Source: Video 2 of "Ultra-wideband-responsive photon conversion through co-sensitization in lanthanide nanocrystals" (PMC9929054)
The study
The authors make layered lanthanide nanocrystals that contain several light-absorbing ions, and test them as fluorescent probes under different light sources, including imaging in living mice.

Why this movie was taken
It is one of a set of whole-body angiography recordings made with different light sources (808-nm laser, white LED, 980-nm laser); this one uses the 808-nm laser at 0.12 W per square cm. An isoflurane-anaesthetised female Balb/c mouse (bought at 8 weeks), with hair removed from abdomen and legs, receives polymer-coated, erbium-containing nanocrystals (Er-PP, about 50 mg/kg) intravenously. An InGaAs camera behind a 1500-nm long-pass filter records near-infrared light; the probe emits at 1527 nm. Cyan is presumably a display colour: brighter means more detected near-infrared signal. Single panel. The printed clock runs from 00:00 to 05:58 min (read as min:s). Recording is said to run from injection, but whether 00:00 is the exact moment of injection is not stated. No scale is given.

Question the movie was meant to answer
Where and when does near-infrared signal appear in the body after injection under 808-nm excitation, and what anatomical detail can be made out?

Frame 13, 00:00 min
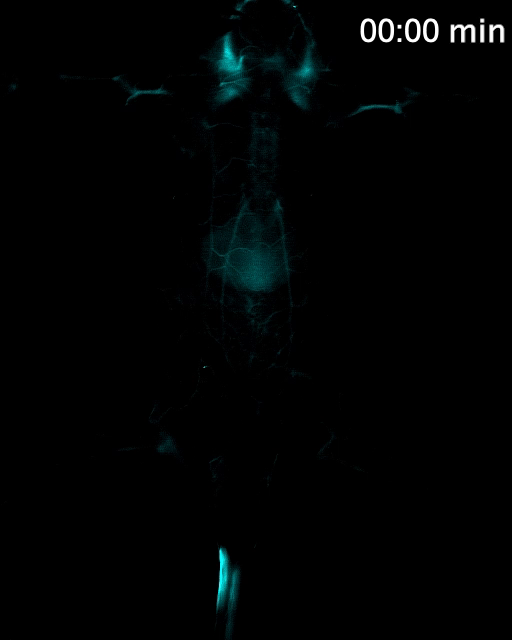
The mouse's circulation is the system here: the heart drives blood through the arteries, capillary beds and veins, and macrophages lining the liver sinusoids (Kupffer cells) remove foreign particles. Er-PP nanocrystals injected intravenously should travel with the plasma, so their 1527-nm emission under 808-nm light maps perfused vessels first and, later, any organ that retains particles. Brightness also depends on depth, because tissue and water absorb this light, which favours vessels just under the skin.

At clock 00:00 the probe has already been through the heart and lungs and reached the systemic circulation, since vessels in the neck, face and both forelimbs carry signal; the clock therefore probably starts after the first pass. The tail vessels are brightest, consistent with tail-vein injection, though the route is not specified. Paired vessels run down the belly wall from the costal margin, probably the superior epigastrics, with fine branches linking them to a longer vessel along one flank. The faint ladder-like midline of the chest fits the sternum and its flanking vessels. Below it the liver glows diffusely, which could be blood in its sinusoids or early Kupffer-cell capture; one frame cannot separate these. The hindlimbs are only faintly marked, and the deep great vessels cannot be made out.

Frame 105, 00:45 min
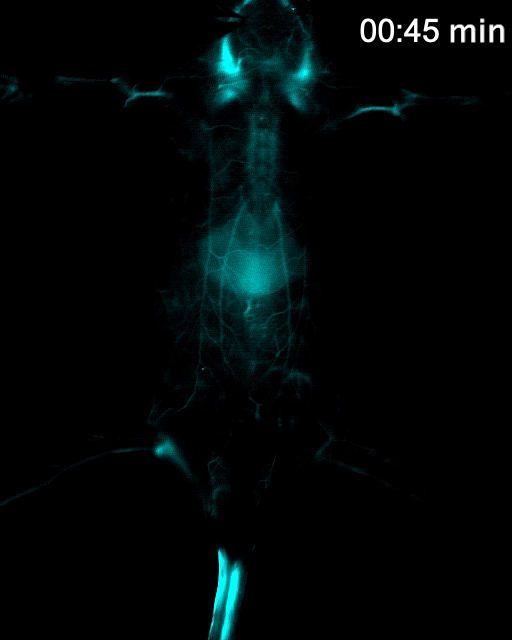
A large bolus of Er-PP enters through the tail, returns to the heart and is pumped to the body, and these frames catch the sequence. Little changes until clock 00:15, when the tail veins brighten at least fivefold, which supports tail-vein injection. A hooked vessel at the tail base fills at 00:16, and by 00:18 an oblique vessel carries signal from there to the groin on one side. The chest midline brightens diffusely at 00:18 to 00:19, probably the heart and lungs, and the neck, flank and mid-abdominal vessels follow at 00:20 to 00:22. Because the oblique vessel fills before these, it is probably a vein draining the tail. Neither hindlimb fills abruptly; both brighten slowly and together.

The liver rises last, mainly between 00:24 and 00:29, to more than twice its earlier level. Gut blood arriving through the portal vein could explain a lag of a few seconds. Its glow then nearly levels off, which fits filling sinusoids better than steady Kupffer-cell capture, without excluding capture. The tail and hooked vessel dim by 00:45 as the bolus clears.

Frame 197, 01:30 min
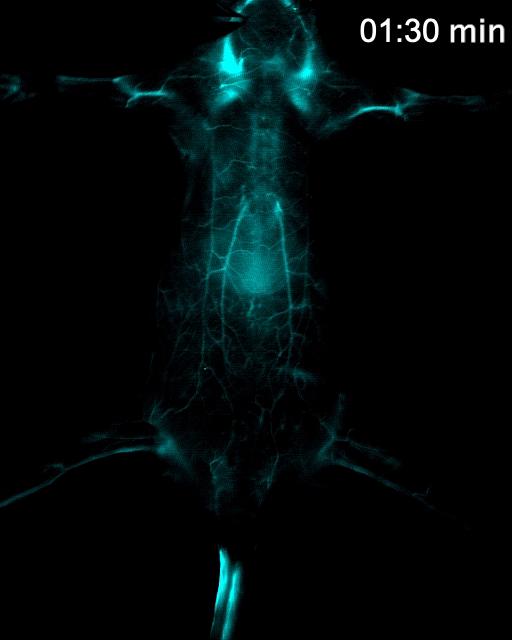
The circulation is turning the uneven bolus into a more general filling, with Er-PP signal shifting from the liver centre and tail toward the body wall and limbs. The superior epigastrics brighten steadily, most clearly after clock 01:07, and their side branches and the fine chest and flank vessels become traceable. Slow-filling skin veins probably contribute. A mouse's blood recirculates within seconds, however, so a rise this slow also suggests continued probe release from the tail, or skin vessels dilating under isoflurane or warming; diameter and flow are not measured.

The liver centre and the mid-abdominal vessels below it fade by about a tenth over the same interval, while the outer liver holds its level and the zone under the costal margin brightens. A display or laser change across the whole field could not do this, so the early peak in the visceral blood is probably being diluted into the rest of the circulation, or local blood volume is falling. Dominant, growing Kupffer-cell retention is not supported so far. The oblique groin vessel fades to less than half its peak by 01:07, while both hindlimbs brighten in parallel two- to threefold, which favours a transient one-sided drainage of the tail over limb position.

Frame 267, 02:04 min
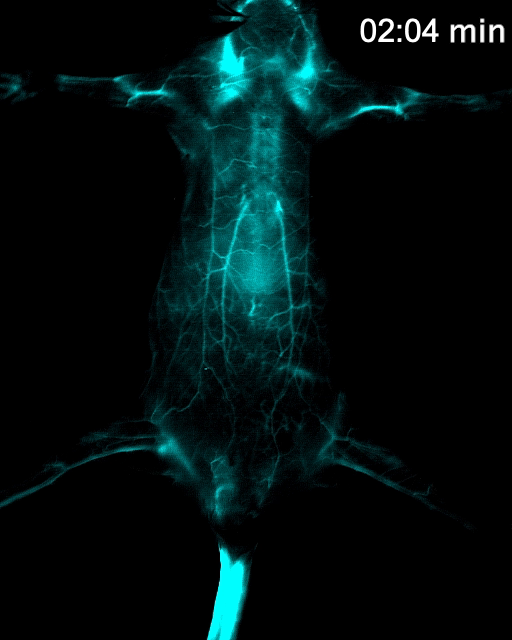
The circulation receives more Er-PP from the tail in two new pulses, so the injection is probably being given in portions. The first enters at clock 01:37 to 01:38, lights the hooked tail-base vessel by 01:40, the chest midline by 01:42, and the neck, body wall and limbs at about 01:43. The liver answers last, rising by about a sixth between 01:45 and 01:50 and then holding. This repeats the order of the earlier bolus, and the two- to three-second liver lag again fits delivery through the gut and portal vein.

The hooked vessel loses almost two thirds of its peak by 01:57 and refills at 01:59 to 02:00 with the second pulse. Such quick filling and washout fits fresh probe draining toward the trunk in a vein, though which vein is unclear. At 02:04 that pulse has reached the chest and is entering the body wall, but the liver has not yet responded. The groin on the earlier favoured side brightens with each pulse, supporting one-sided drainage. Each portion leaves the vessels at a higher level, as expected if the plasma concentration rises. The liver's step followed by a level is what blood filling its sinusoids would give, so Kupffer-cell capture is still not needed to explain it. Saturation in the tail prevents comparison of pulse sizes.

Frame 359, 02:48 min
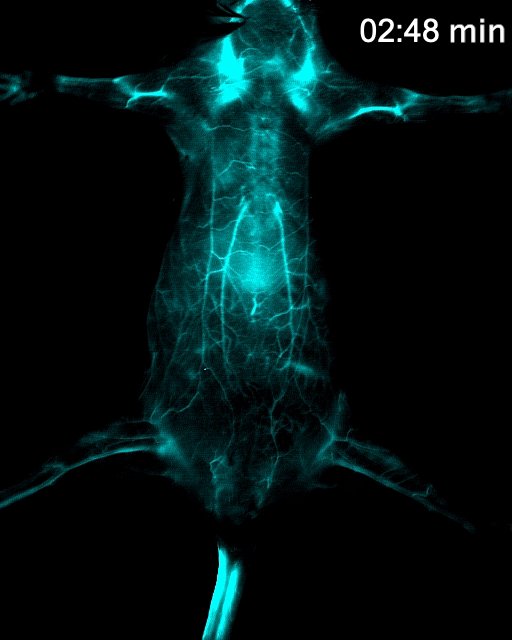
The last tail portion of Er-PP now reaches the whole circulation. The neck, belly-wall and limb vessels step up at clock 02:04 to 02:06, and the liver follows at 02:05 to 02:10, by about a quarter, while the hooked tail-base vessel empties. Chest first, then body wall, then liver is the same order as in the preceding pulses, and fits venous return through heart and lungs followed by portal delivery. The tail then fades into two parallel bright bands, probably the lateral tail veins, and no new pulse appears, so active delivery may be complete while residual probe washes out.

After the step the chest midline is level and the liver gains only a few per cent to 02:48, which is best explained by more probe in sinusoidal blood; Kupffer-cell capture should add a slow rise, which is not distinct yet. The limbs have not settled: the hindlimb vessels gain another fifth to a quarter, and the forelimbs and fine lower-abdominal loops also brighten, probably as slower peripheral beds equilibrate, although vasodilation could contribute. A faint diffuse patch is emerging at the flank edge below the ribs, opposite the hooked vessel's side.

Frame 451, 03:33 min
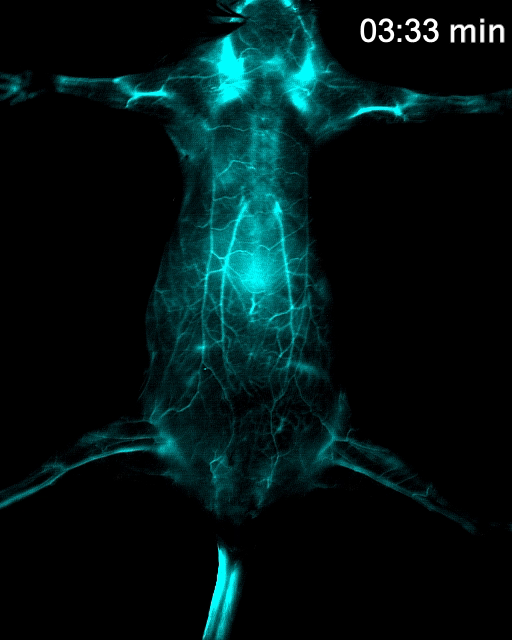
The central circulation reaches a plateau while the periphery keeps filling. The neck and chest midline change by only a few per cent, and no new pulse of Er-PP enters from the tail, whose bands thin as residual probe washes out. The hindlimbs, however, brighten by about a third, the forelimbs by about an eighth, and the lower belly-wall vessels also gain. Slow skin and limb beds are therefore probably still equilibrating with the blood; vasodilation, or some leak into tissue, could contribute. The liver gains about 6 per cent, small enough to be more blood-borne probe, so Kupffer-cell capture remains undecided.

The diffuse patch at the flank edge below the ribs grows by more than half. Its place suits the spleen, a blood-rich organ that filters particles, but its identity is uncertain. On the opposite flank a blurred spot beside the flank vessel strengthens steadily, by about 70 per cent, and the curved vessels of the lower abdomen rearrange while one segment brightens. The skin vessels crossing these places stay put, so the moving structures probably lie deeper. Intestinal loops with their wall or mesenteric vessels, carried toward the skin by gut movement, would explain this better than new filling, although local changes in gut blood flow could contribute.

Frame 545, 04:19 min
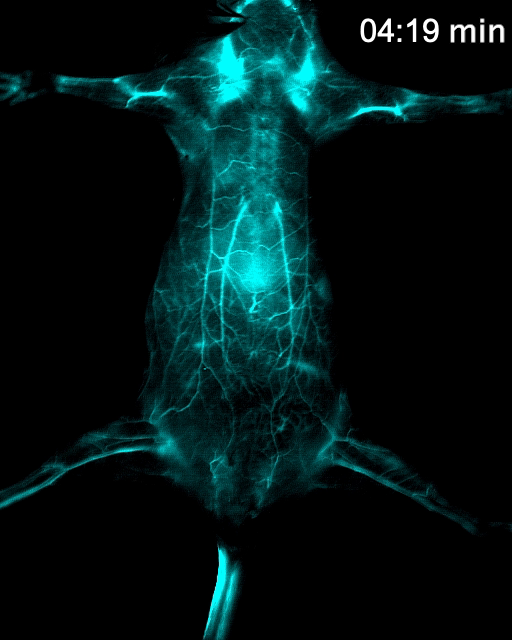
The central circulation holds its plateau, with the neck and chest almost unchanged, while the hindlimbs still gain nearly a fifth and the forelimbs about a tenth. No new pulse of Er-PP enters from the tail, whose bands thin further. About 90 s at this central level means many passes through the liver for mouse blood, so fast clearance of the polymer-coated crystals looks unlikely. The limb rise is slowing, as expected of peripheral beds approaching equilibrium. The liver gains only 3 to 5 per cent, so slow uptake there remains possible but undemonstrated.

The diffuse patch at the flank edge brightens by about half again, far faster than the limbs or liver and without a rise in the central vessels. If it is the spleen, slow filling of its blood spaces or retention by its macrophages would explain this, although an organ sliding toward the skin could also do so.

The blurred spot on the opposite flank rises a little further, then fluctuates from frame to frame while the limbs stay still, probably because breathing moves a deeper vessel or gut loop. The curved lower-abdominal vessels keep rearranging gradually under skin vessels that hold their course, which still favours slow intestinal movement.

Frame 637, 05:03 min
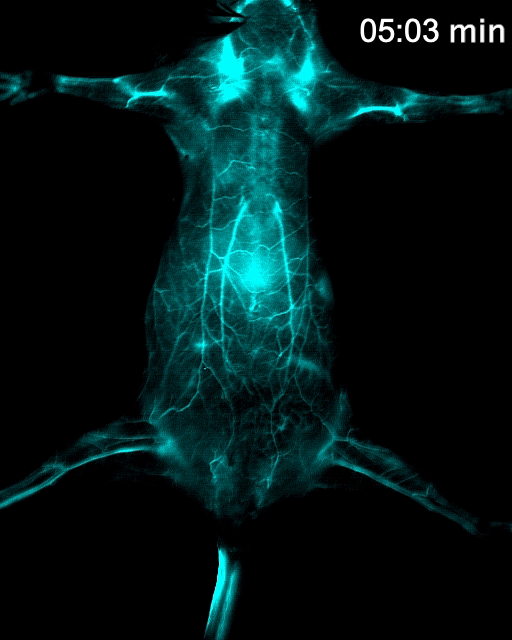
The central circulation stays level, and the limbs approach it: the hindlimbs gain only about a tenth and the forelimbs a little less, roughly half their earlier rate, while the tail delivers no new pulse. Er-PP has now remained visibly in the blood for almost three minutes since the last portion, strengthening the case for slow clearance.

The liver gains about 4 to 6 per cent, in its centre and its outer parts, without matching brightening of the neck or chest. That is the direction expected of slow Kupffer-cell capture, but the gain is small and resembles that of the slowly filling limbs. The diffuse patch at the flank edge, just below the ribs, brightens much more, by about 40 per cent, and shows a sharper outline. Its position and its slow, sustained gain make spleen a reasonable guess, but retention there cannot be separated from slow blood filling or from the organ moving nearer the skin.

The blurred spot on the opposite flank now fluctuates without a clear trend while the skin vessels keep their course, which favours breathing moving a deeper structure. The mid-abdominal vessels just below the liver continue to shift slowly headward, so the abdominal contents are moving as well as filling.

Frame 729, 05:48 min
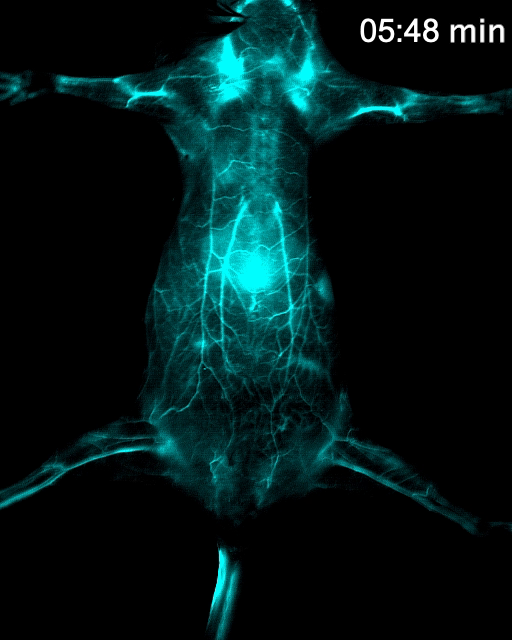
The liver now gains Er-PP signal faster while the blood stays loaded, the pattern expected if Kupffer cells, perhaps with sinusoidal endothelium, have begun to retain particles. Its unsaturated outer parts rise by about 12 per cent from clock 05:03, and the rate roughly doubles or more after 05:20, while the saturated centre widens and the tissue beside the superior epigastrics brightens too. The limbs gain at most about 5 per cent and are nearly level, and the tail delivers no new pulse, so extra probe in the plasma is unlikely to be the cause. The chest midline falls by about 4 per cent and one side of the neck by about 3 per cent, so a small loss from the central blood is possible.

The gain is a smooth trend, independent of the frame-to-frame flicker of the blurred flank spot, so breathing alone does not explain it. A rise in liver blood volume, or a slow shift of the liver toward the skin, could still contribute, and the zone under the costal margin gains little, which fits a local shift as well as uptake.

The possible spleen patch brightens by a further third. Two particle-filtering organs gaining together strengthens retention as an explanation, but the patch began rising minutes before the liver's faster phase.

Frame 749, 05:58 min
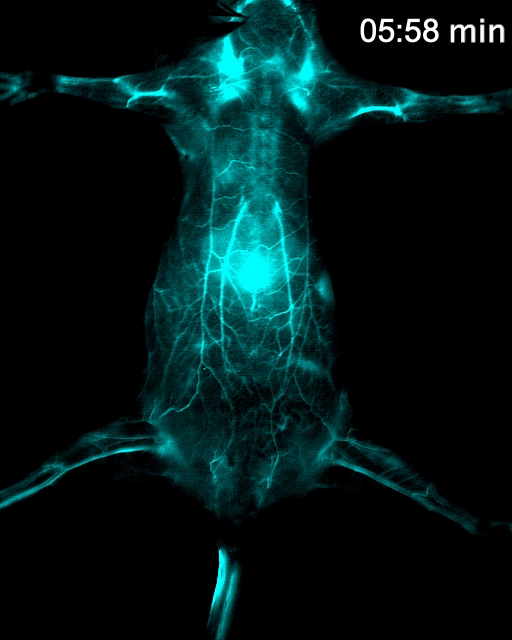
The circulation shows no new filling in these last ten seconds: the tail delivers no pulse, and the limb and belly-wall vessels keep their brightness. Er-PP therefore remains largely in the blood almost four minutes after the last visible portion, which argues against rapid clearance. The chest midline continues its slight fall.

The liver keeps gaining: its saturated centre widens by about a fifth, and its unsaturated outer part brightens by about 3 per cent, as fast as just before. The widening is almost continuous and does not follow the flicker of the blurred flank spot, so breathing is a poor explanation for it. This still fits early Kupffer-cell capture, but a slow change in liver position or blood volume remains possible, and only later imaging could show retention as the vessels dim. The possible spleen patch also gains a few per cent. The curved lower-abdominal vessels barely rearrange, consistent with slow intestinal movement.

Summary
The heart distributes Er-PP with the blood, and its 1527-nm emission maps perfused vessels, favouring shallow ones. At 00:00 the neck, forelimbs, liver and tail already carry signal, so first arrival precedes the clock. Three tail pulses then enter at about 00:15, 01:38 and 02:00, suggesting injection in portions. Each follows one order: tail, tail-base vessel, chest midline (probably heart and lungs) within about 3 s, neck and body wall within about 5 s, and liver 2 to 4 s later, as portal delivery could produce. This points to tail-vein injection. Between pulses, to 01:30, the liver centre fades by about a tenth while skin and limb vessels fill. After 02:48 the neck and chest stay nearly level, but the hindlimbs almost double by 05:10 before levelling, probably as slow beds equilibrate. Most probe seems to stay in the blood, in line with blood half-times of 18 to 21 min for other coated lanthanide particles [PMC6891904]. A flank patch below the ribs, possibly spleen, rises about fivefold from 02:48 to the end, and the liver rises faster after about 05:20. This fits early macrophage capture, although organ position or blood volume could contribute. Breathing and probably gut movement shift deeper abdominal structures.

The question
The movie answers this partly. Its anatomical detail is clear: by 01:30, and best from 03:33 to 05:58, the superior epigastrics with their branches, chest and flank vessels, limb vessels and fine lower-abdominal loops can be traced. Liver, chest and neck signal is largely diffuse, and the deep great vessels are not resolved. The order of filling is visible for the three later portions (00:15 to 00:29, 01:38 to 01:50 and 02:00 to 02:10). First arrival is missed, because vessels are already labelled at 00:00. Arteries and veins cannot generally be separated, saturation hides tail and late liver levels, and this movie alone cannot compare light sources.

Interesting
First, the flank patch rises steadily for minutes while neck and chest are level, and the outer liver joins with a gain of about 15 per cent after 05:03. Related erbium nanocrystals collect in liver and spleen over 48 h [PMC5622117], so this may be capture beginning; confidence is low to moderate. In the companion 980-nm recording a similar patch on the same flank also rises, but the liver stays level, and in the white-LED recording the liver falls, so the late liver gain is not general. Breath-gated imaging over hours, blood erbium measurements and macrophage depletion with clodronate liposomes would test it.

Second, an oblique vessel from the tail base to one groin fills about 3 s after the tail, before the body wall, and that groin brightens with every pulse, while both hindlimbs fill slowly and together. Tail blood may drain through a collateral on that side; confidence is moderate for the asymmetry, low for the route. Injecting the opposite lateral tail vein slowly, with high-speed imaging, would test it.

Third, lower-abdominal vessels rearrange while the overlying skin vessels stay put, and a blurred spot on the other flank strengthens nearly threefold from 02:30 to 04:00, then flickers. Gut movement probably explains the slow changes, breathing the flicker; confidence is moderate. Respiratory recording and a drug that stops gut motility would separate them.

